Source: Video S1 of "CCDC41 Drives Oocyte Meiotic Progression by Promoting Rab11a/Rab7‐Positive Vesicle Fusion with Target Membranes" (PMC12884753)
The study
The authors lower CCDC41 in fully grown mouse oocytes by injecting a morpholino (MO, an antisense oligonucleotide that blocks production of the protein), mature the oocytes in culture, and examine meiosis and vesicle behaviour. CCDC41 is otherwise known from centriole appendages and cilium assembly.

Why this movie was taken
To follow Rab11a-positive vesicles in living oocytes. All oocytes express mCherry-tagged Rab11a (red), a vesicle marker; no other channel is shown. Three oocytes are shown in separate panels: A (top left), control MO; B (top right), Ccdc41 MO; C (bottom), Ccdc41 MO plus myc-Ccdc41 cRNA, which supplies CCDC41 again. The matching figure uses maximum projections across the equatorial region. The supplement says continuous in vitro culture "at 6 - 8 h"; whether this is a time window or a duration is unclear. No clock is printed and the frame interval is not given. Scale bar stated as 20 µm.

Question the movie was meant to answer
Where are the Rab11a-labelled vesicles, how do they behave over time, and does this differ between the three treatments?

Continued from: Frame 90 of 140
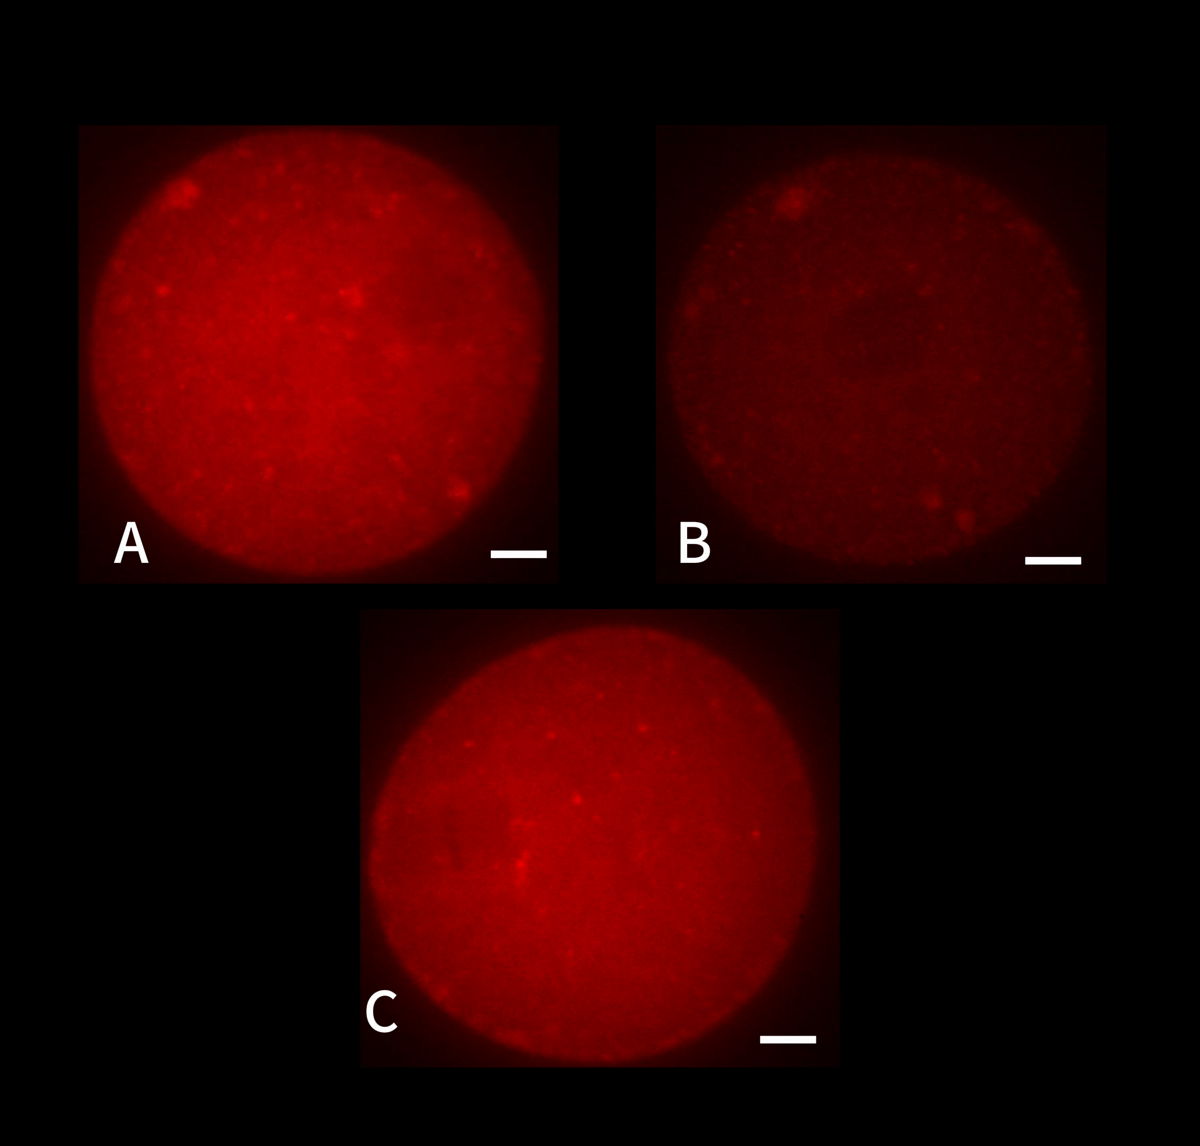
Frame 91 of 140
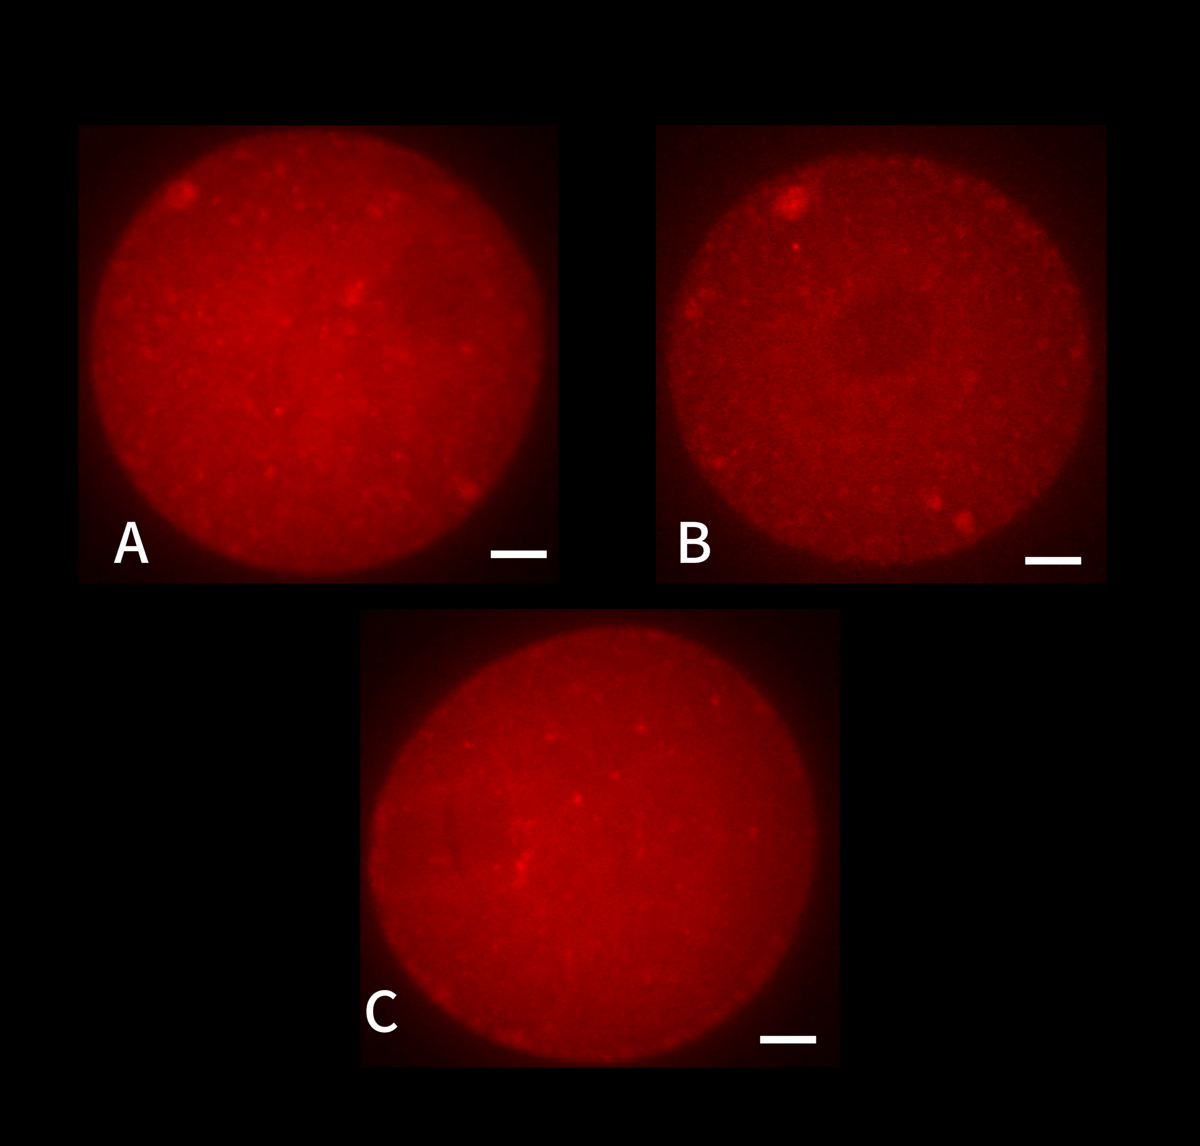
The rescue again holds its Rab11a vesicles steadier than the other two. Over this single step at least four bright puncta, the streak beside the presumed inner spindle pole and the dark bar stay in place, with only a few vesicles gained or lost. The control replaces several sharp puncta, though the cluster bordering its Rab11a-poor region persists and becomes more oblique, probably as vesicles rearrange around a lasting site.

In the knockdown, puncta near the border of the central region largely fade, and a sharp one appears just inward of the largest cortical body. It may have left that body, run in or entered focus. The larger bodies keep their places. The whole knockdown panel rebounds, background included, just as this bright punctum appears, further weakening my idea that bright vesicles cause the dimming; display or illumination flicker remains likelier than Rab11a change. The central region now reads as round. Alone that could suggest an intact nucleus, but it began as a long band and rounded gradually, so a spindle now seen nearly end-on is likelier.

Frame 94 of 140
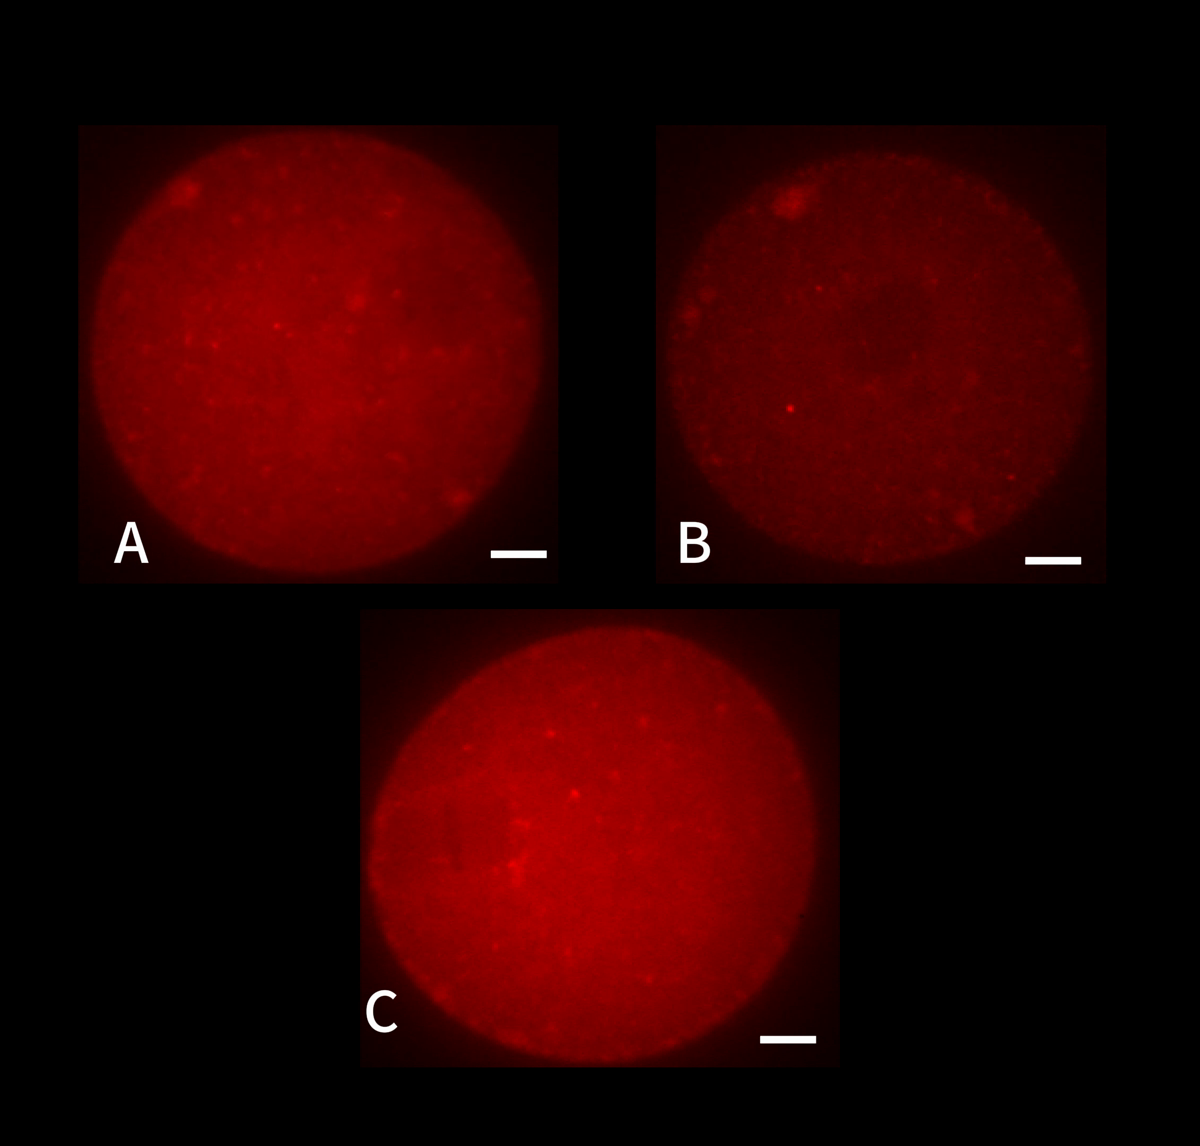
The knockdown oocyte keeps some Rab11a vesicles confined around its central region while others turn over, so local retention there does not require normal CCDC41. A punctum on the region's border stays put for three frames, becoming less sharp, and a small elongated one lies over the region without travelling. Projection could place it above or below a spindle, or it may sit among the microtubules. A larger cortical body loosens while its neighbour briefly grows a tail, probably through vesicle exchange. The abrupt dimming again coincides with a very bright punctum, so display rescaling is back in play; Rab11a loss is not indicated.

In the control, the cluster beside the Rab11a-poor region becomes rounder and weaker, and a short row of puncta toward the cortex is again visible, suggesting a recurring route or alignment. The rescue retains most bright puncta and its dark bar, while vesicles at the presumed inner pole spread into looser groups. No Rab11a-poor region migrates.

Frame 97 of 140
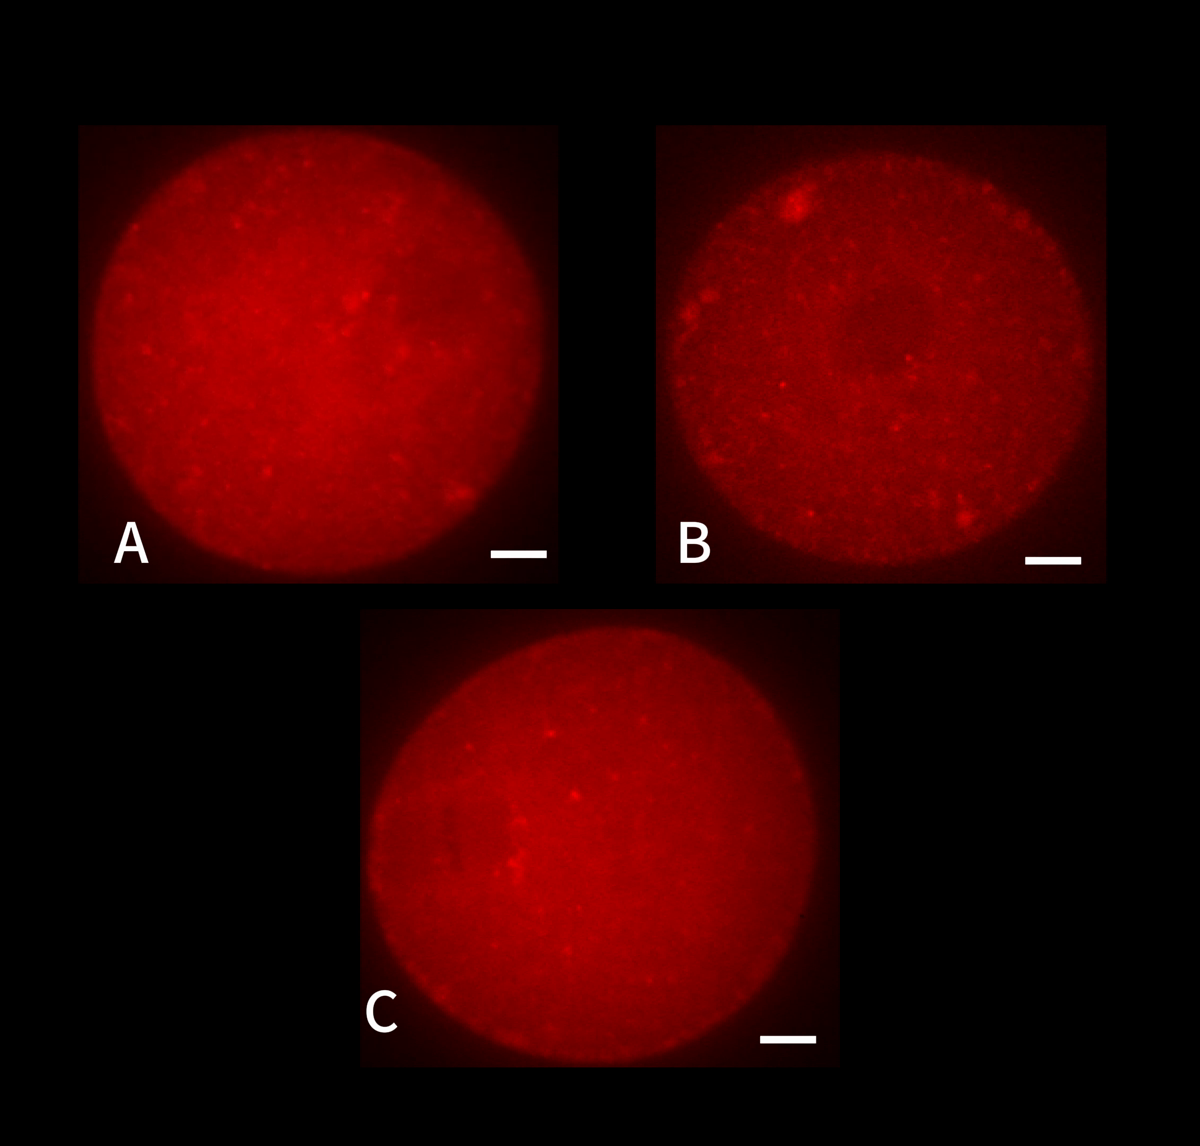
Rab11a vesicles keep associating with the site beside the control's Rab11a-poor region. A sharp punctum appears against the cluster there and is still next to it one step later, slightly shifted, with a short chain of vesicles trailing below. This looks like a vesicle docking, although no approach path is visible. Meanwhile the control's largest cortical body weakens to a faint patch while the opposite one persists, so local dispersal or defocus is likelier than a whole-cell change.

The knockdown loses its intense interior punctum as the whole panel rebrightens, again favouring display rescaling. A punctum then appears on the border of its central region, stays close to that spot for a step and gains neighbours, so vesicles can still pause there without normal CCDC41. The region now has a clear, nearly circular outline, about a fifth of the cell's diameter, as expected of a spindle seen close to end-on.

The rescue keeps its brightest puncta, inner-pole vesicles and dark bar. No Rab11a-poor region migrates.

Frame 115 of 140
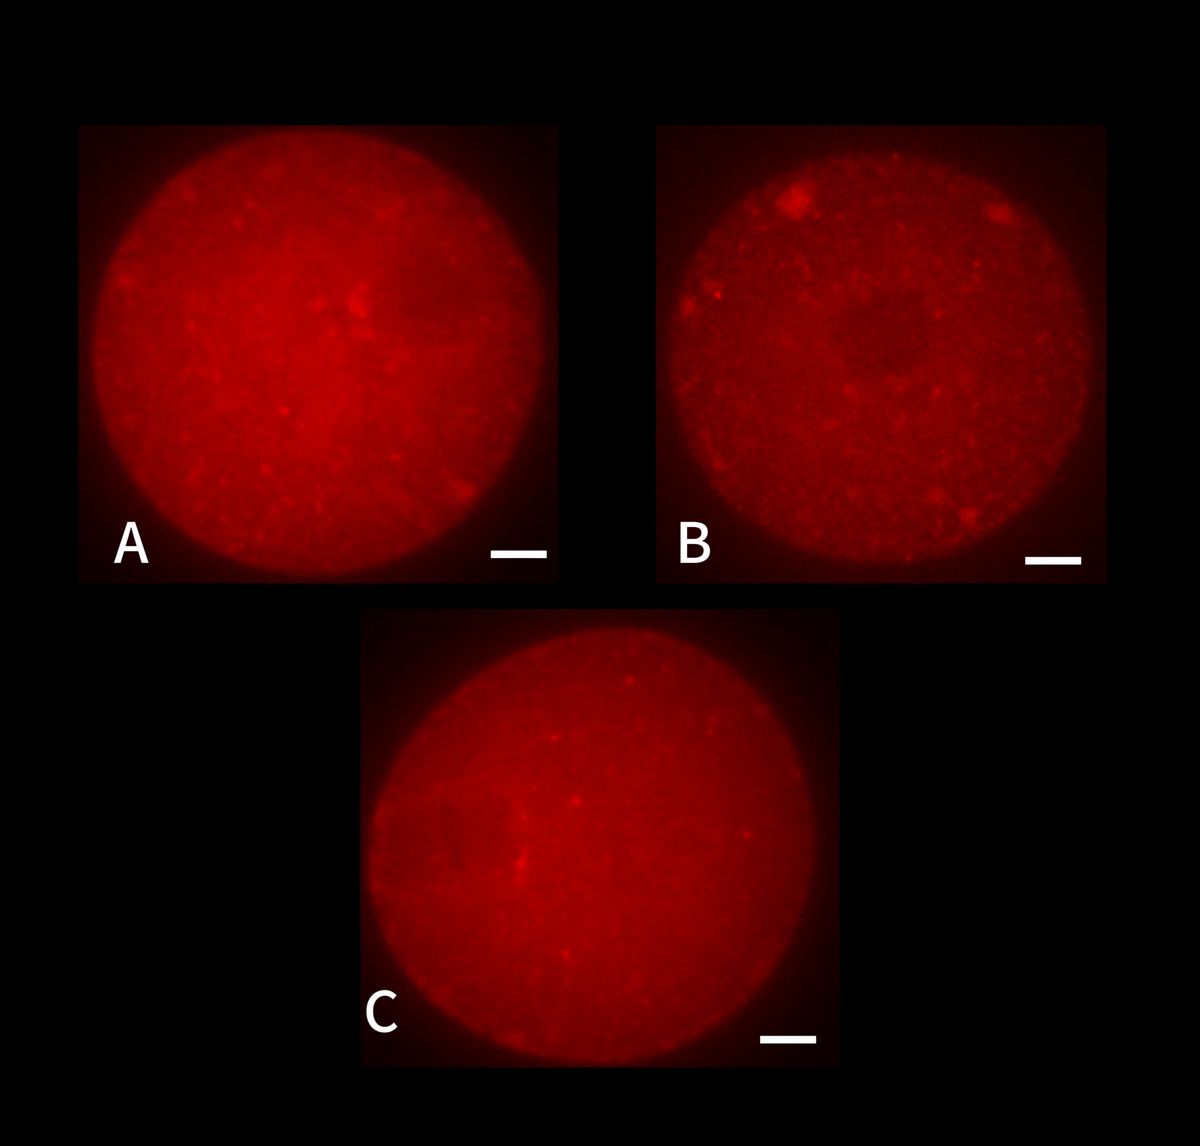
The rescue oocyte now gives its strongest evidence that Rab11a vesicles can stay in place. One bright interior punctum persists throughout, and two others stay recognisable through the second half. Several shift only slightly and in roughly the same direction, suggesting slow cytoplasmic creep or drift around tethered vesicles, although a shorter frame interval in this panel could also explain it. Vesicles at the presumed inner spindle pole tighten into a bright punctum with a tail; the dark bar is fainter.

The control's interior puncta turn over, while the cluster beside its Rab11a-poor region persists, gains neighbours and ends brighter, consistent with local capture or resupply. What remains of its largest cortical body goes on fading gradually in place, as dispersal or a slow focal change would produce, and the region itself has become rounder.

In the knockdown, a cortical body on the flank brightens, weakens and returns, as expected from vesicle exchange or focus changes. Its central region keeps its size and rounded form, even where its outline is hard to see in a single dim frame. No Rab11a-poor region clearly migrates.

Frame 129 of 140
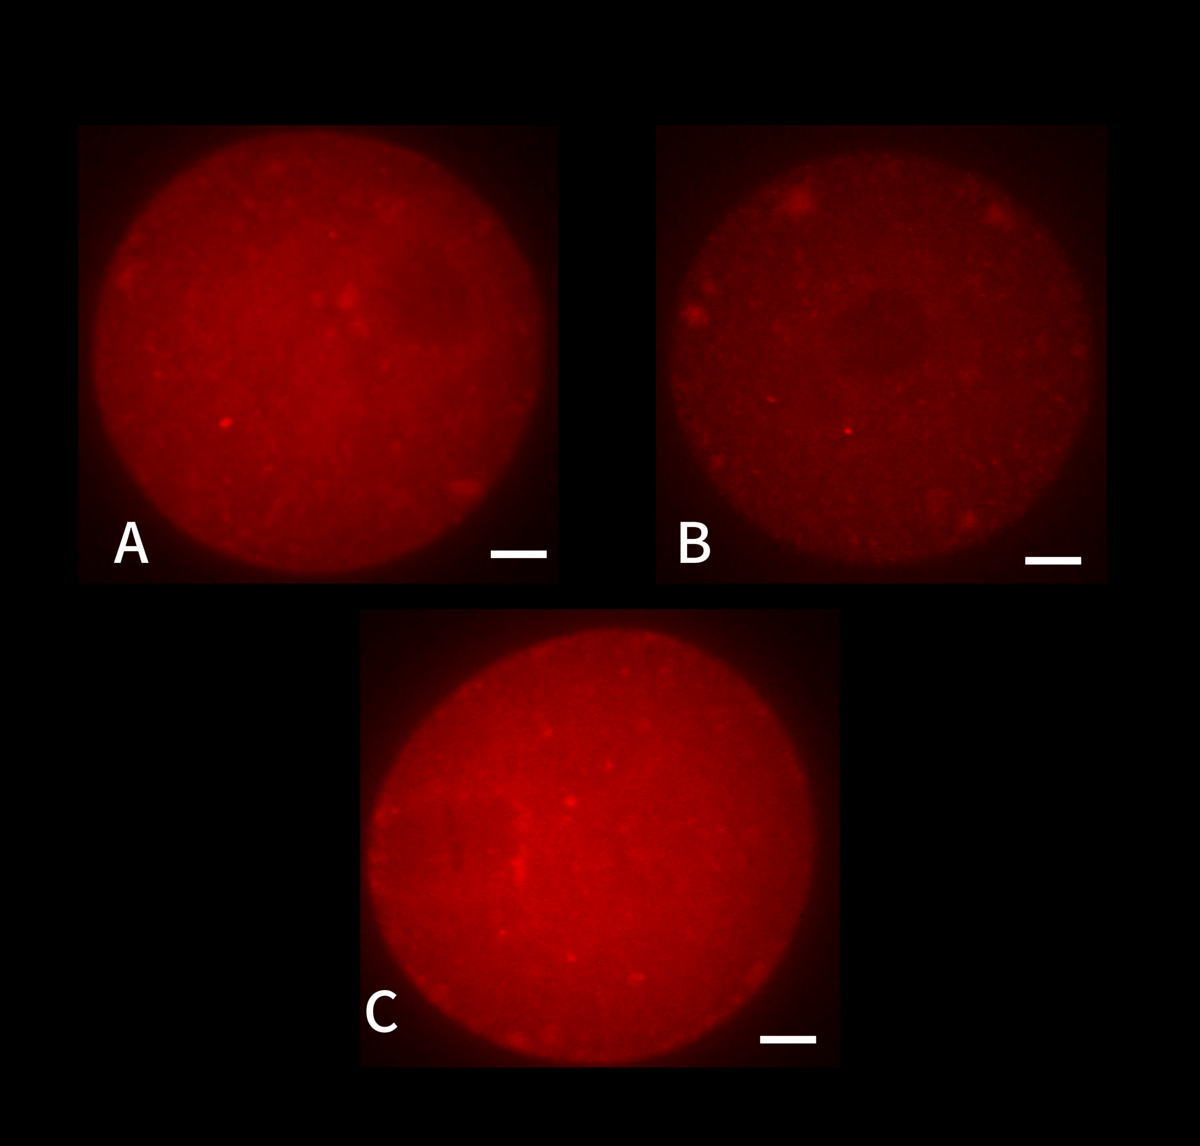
Rab11a vesicles keep gathering beside the Rab11a-poor region in the control and rescue, while the clusters themselves rearrange. In the control, the compact cluster loosens into several neighbouring groups without leaving the region's inward border, as expected if vesicles are retained around a lasting site. In the rescue, the punctum with a tail spreads into a broader streak at the presumed inner spindle pole. The dark bar persists, and two interior puncta remain with only slight shifts as others appear or fade.

The knockdown replaces its sharp puncta almost continually. One appears briefly at the central region's border and others beside larger cortical bodies, but none founds a lasting cluster at that border. The flank body becomes compact and stays so for most of the interval, so larger accumulations still hold together without normal CCDC41. The central region stays rounded, and the control's has become almost circular too, with a rim of vesicle-bearing cytoplasm between it and the cortex, so rounding is not special to the knockdown. The final dimming again accompanies an intense punctum, favouring display rescaling. No Rab11a-poor region migrates.

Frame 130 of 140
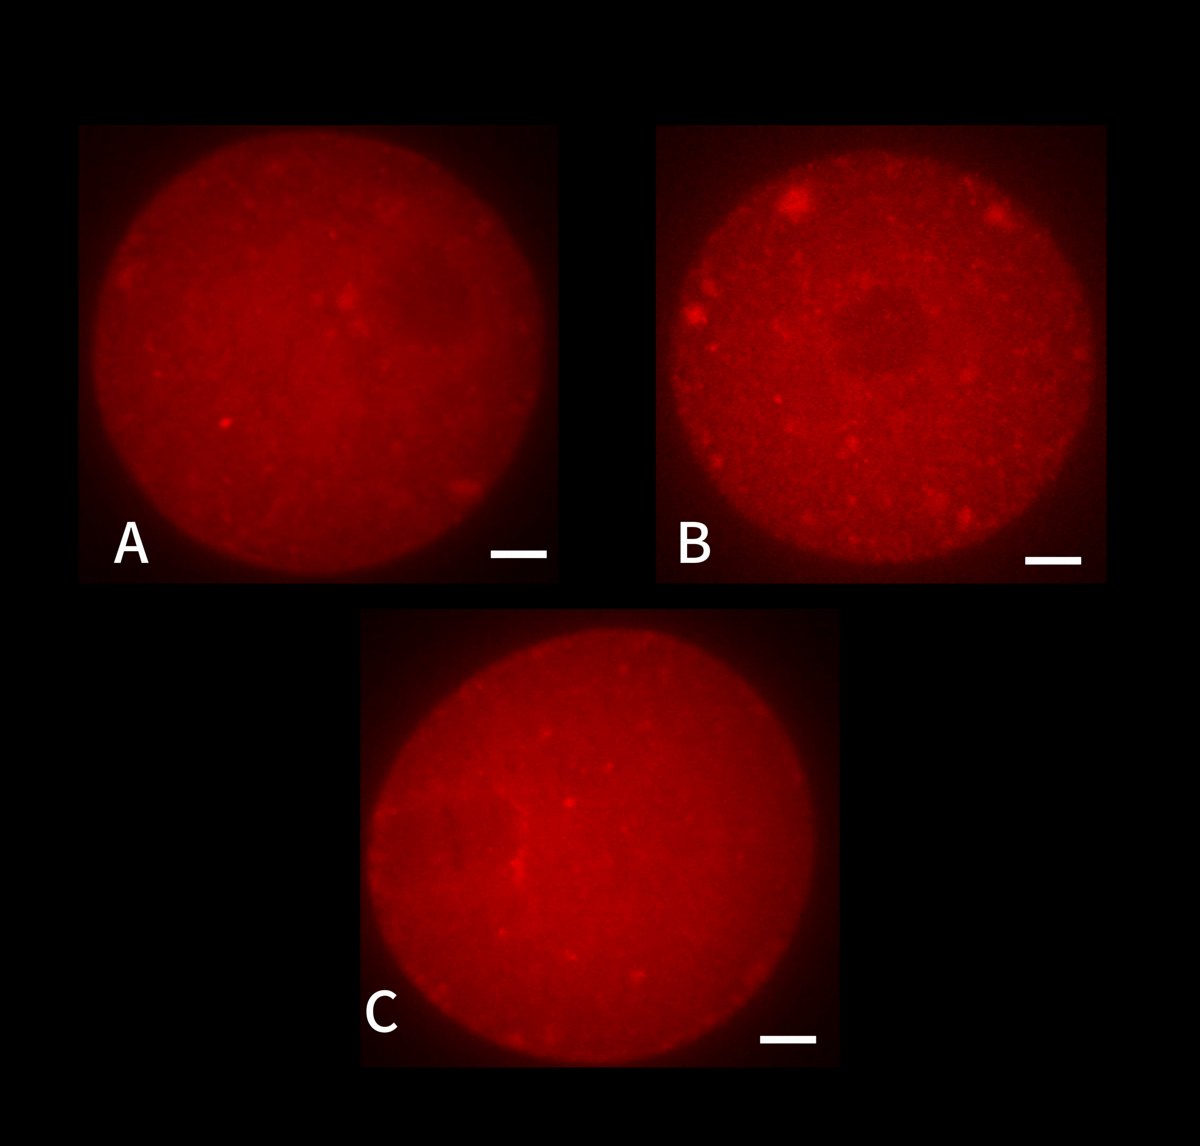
The knockdown oocyte again renews its small Rab11a vesicles around stable larger accumulations. Its most intense interior punctum disappears, leaving a softer patch close by that may be the same vesicles defocused or a cluster previously hidden by the dimming. Another interior punctum probably shifts slightly, as expected from a short run or stirring, while the cortical bodies stay in place. The whole panel rebrightens as the intense punctum is lost, again fitting display rescaling. The central Rab11a-poor region keeps its rounded outline.

The control's image is repeated here, as it is about every sixth frame, so its stillness is not vesicle arrest. Its panel therefore holds fewer recorded images than the others, and the panels may not share one frame interval, which makes comparisons of vesicle speed between them unsafe.

The rescue's bright puncta creep only slightly, and vesicles at its presumed inner spindle pole loosen a little without leaving. No Rab11a-poor region migrates.

